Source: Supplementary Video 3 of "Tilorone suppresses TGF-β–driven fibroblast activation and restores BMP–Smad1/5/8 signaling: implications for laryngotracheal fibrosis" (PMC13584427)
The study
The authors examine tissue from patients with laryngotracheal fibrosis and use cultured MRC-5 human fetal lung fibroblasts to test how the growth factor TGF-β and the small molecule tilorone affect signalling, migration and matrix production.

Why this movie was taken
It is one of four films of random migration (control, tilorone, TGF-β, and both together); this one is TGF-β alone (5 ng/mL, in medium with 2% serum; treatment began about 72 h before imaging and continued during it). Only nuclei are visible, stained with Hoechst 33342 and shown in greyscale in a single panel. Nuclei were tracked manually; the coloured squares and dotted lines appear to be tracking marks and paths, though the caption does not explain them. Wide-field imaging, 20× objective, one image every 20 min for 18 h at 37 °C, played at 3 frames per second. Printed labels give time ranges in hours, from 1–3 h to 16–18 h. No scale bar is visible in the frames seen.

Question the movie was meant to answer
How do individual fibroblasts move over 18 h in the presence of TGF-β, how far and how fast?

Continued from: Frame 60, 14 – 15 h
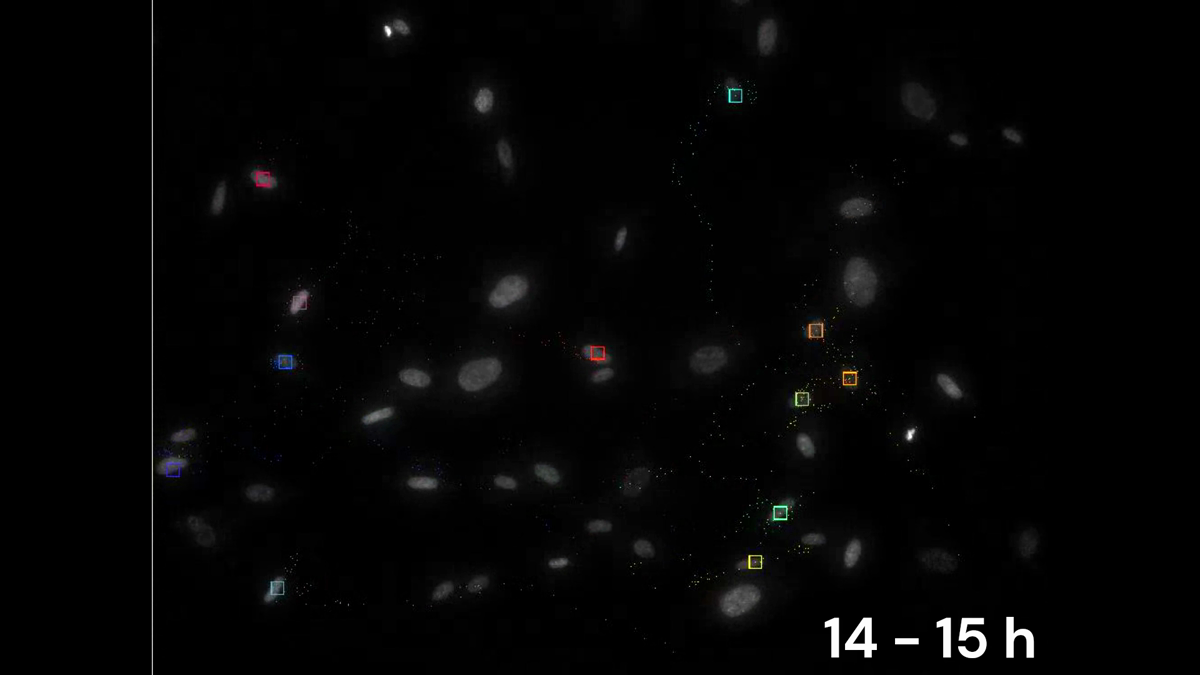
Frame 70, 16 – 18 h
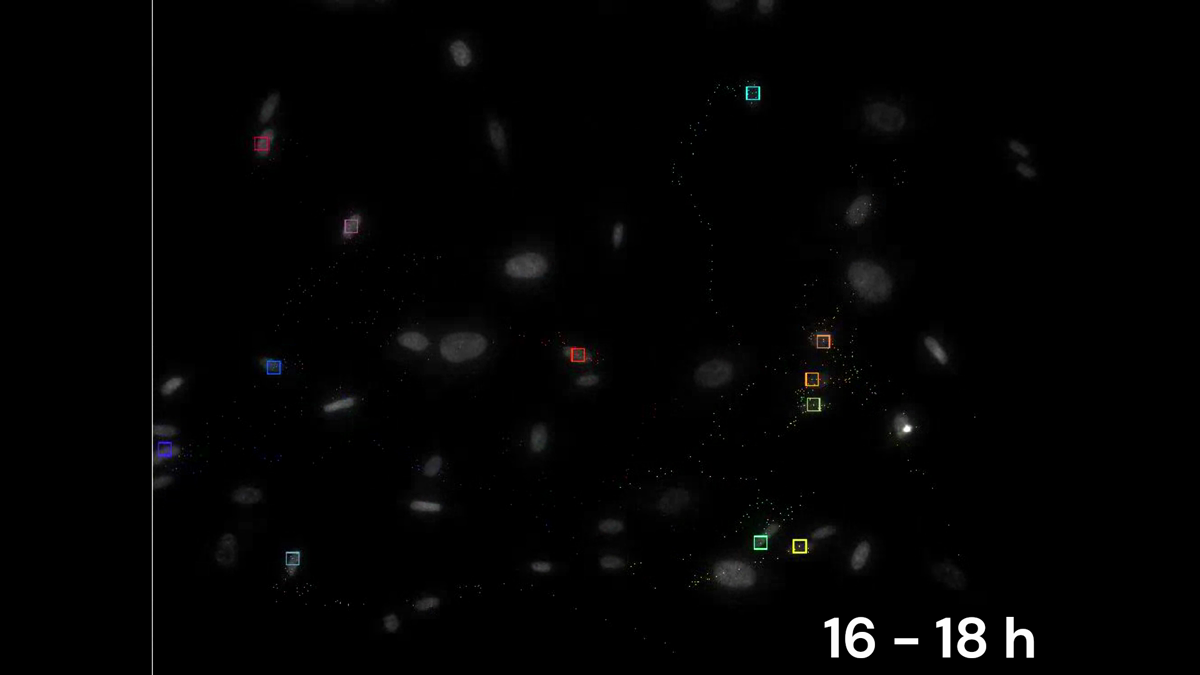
The fibroblast that backed away from its meeting keeps retreating, so it has probably set up a new front rather than merely recoiled. Its tracked nucleus runs about three lengths up and right, slowing late, while the cell it met hardly moves. This fits contact inhibition of locomotion, though a spontaneous turn remains possible.

The formerly compact upper nucleus now leaves its companion and travels about two nuclear lengths up and left. Its cell is therefore alive and motile, which argues strongly against the early death reading.

Other encounters still end in passing. On the upper left, an untracked cell slips alongside its tracked neighbour and ends ahead of it. Near the bottom, one tracked cell surges right and stops, then another moves down and left. Contact therefore probably alters polarity only sometimes. Despite these runs, the tracked cells are slower overall: since about 13 h they average under 0.4 nuclear lengths per 20 min, against about 0.6 before.

At right, an untracked fibroblast travels over three nuclear lengths until its nucleus overlaps the dense chromatin body. That body still shows no sister separation, increasingly favouring death over mitosis. The migrating cell may be crossing it or engulfing it, but DNA alone cannot tell. The other dense body is lost near the upper edge, fate unknown.

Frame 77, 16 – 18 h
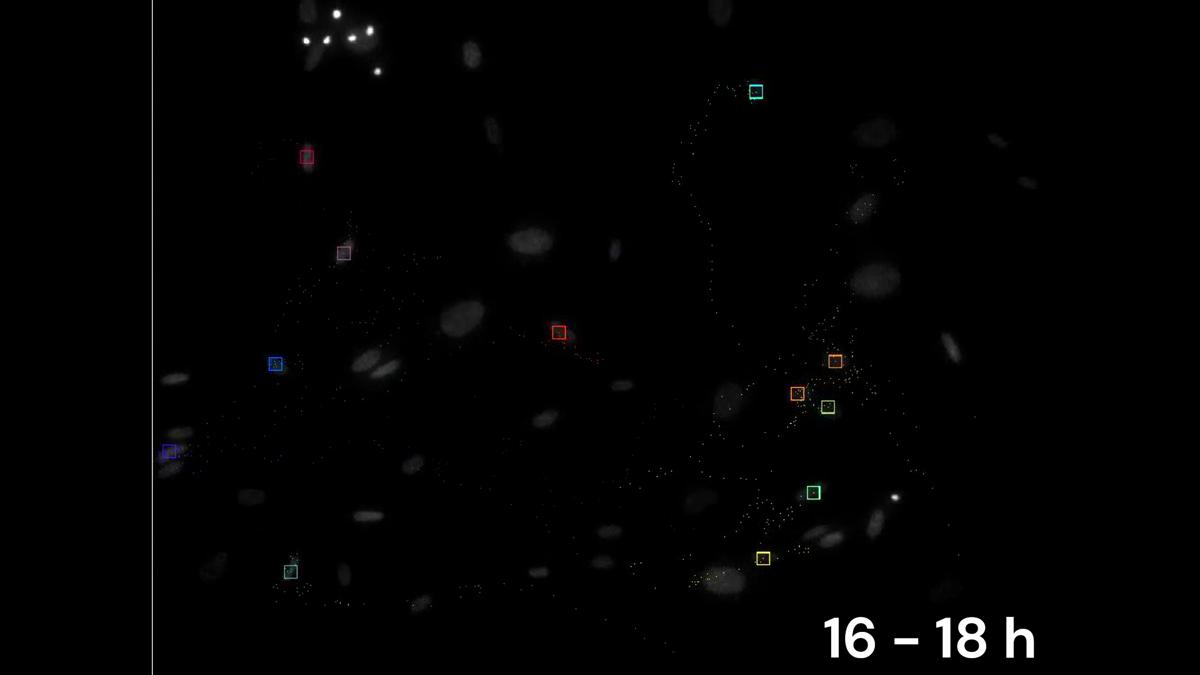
Fragments of dead cell material probably enter the field from the upper-left edge: two, three, five, then six small, intensely bright bodies. Their number and separation argue against mitosis and fit apoptotic bodies with compacted chromatin. They may derive from the dense body lost near that edge, though none was seen to form. Two lie over a dim, intact-looking nucleus and the rest surround it, and the group moves in together, so a crawling cell may be carrying them, but drifting is possible.

At right, the dense body moves down behind the fibroblast that reached it. The shared direction favours the cell dragging or having engulfed it over a simple crossing, and the body still has not divided, again favouring death.

Polarity keeps resetting, though most cells remain slower than before 13 h. The retreating left-hand cell turns back down by about a nuclear length, and its upper-left tracked neighbour also reverses. Near the bottom, two tracked cells cross, one running over two lengths up and right, the other left. Nuclei dim as the bright bodies enter, supporting display scaling.

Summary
MRC-5 fibroblasts probably crawl by protrusion, adhesion and myosin-driven rear release. The film shows only nuclei, which are pulled along by the cytoskeleton and so stand in for cell position. After about 72 h of TGF-β, the cells are not uniformly anchored. From 1–3 h they moved individually, mixing steady runs, bursts, pauses and turns, without one shared direction. Some shared shifts looked like stage drift, but opposite movements showed that most travel was the cells' own.

Between 4 and 13 h, pairs and streams formed but usually broke up within an hour or two, and nuclei often overlapped and then parted. At 14–15 h one close meeting ended in retreat, so encounters may sometimes reset polarity. After about 13 h the tracked cells slowed by roughly 40%, though they were still crossing and reversing at 16–18 h. Nuclei in the untreated control film also slow in its second half, so this need not be an effect of TGF-β; light exposure or ageing medium are possible causes.

One division was seen at 1–3 h and a second cell had probably just divided, so cycling had not stopped in every cell. Dense chromatin bodies at 7–9 and 14–15 h, and a cluster at 16–18 h, suggest some death.

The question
Largely answered in relative units. The film holds 54 different images, which fits one every 20 min for 18 h. After correction for the main stage shifts, the twelve tracked cells end about 1 to 22 nuclear lengths from their starts (median about 9) after paths of about 18 to 35 lengths (median about 27). Some therefore persist and others wander: one runs from the lower right half to the left edge, while two on the right and one on the left end within about two lengths of where they began. The typical step is about 0.4 nuclear lengths per 20 min; one in twenty exceeds about 1.4, and the fastest reach about two. If nuclei are 15–20 µm long, my guess is a median path speed of about 23 to 31 µm/h and net speeds from about 1 to 25 µm/h. Without a scale bar, absolute speeds stay uncertain. One field per condition cannot show TGF-β's effect.

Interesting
1. Many large, pale nuclei move slowly, though not all. Their cells could be flattened myofibroblasts, polyploid or senescent. The twelve tracked cells mostly have smaller nuclei, so measured motility may overrepresent mobile cells. Moderately sure of the pattern, unsure of the cause. Test by tracking every nucleus, then measuring DNA content, α-SMA and p21 in the same cells.

2. The compact upper nucleus nearly doubled in area from the start to about 8 h, passing through a lobed shape to a smooth oval without dividing. It stayed at least twice as bright as its neighbour and later crawled away, so the cell survived. It may have left a failed mitosis without dividing; in drug-arrested cells such mitotic slippage leaves tetraploid survivors [PMC6274067]. Sure of survival, low to moderate confidence in the cause, since Hoechst illumination could itself have disturbed it. Test with histone and tubulin reporters under gentler light.

3. Six dense bodies surrounded a dim nucleus at 16–18 h, another moved behind a passing fibroblast, and an earlier one lay over a pale nucleus at 10–13 h. Fibroblasts may carry or engulf dead-cell debris; they are known to be capable of engulfing apoptotic cells [PMC5712531]. Fairly sure it is dead material, unsure about uptake. Test with a membrane label, a caspase reporter and pH-sensitive labelled apoptotic bodies.

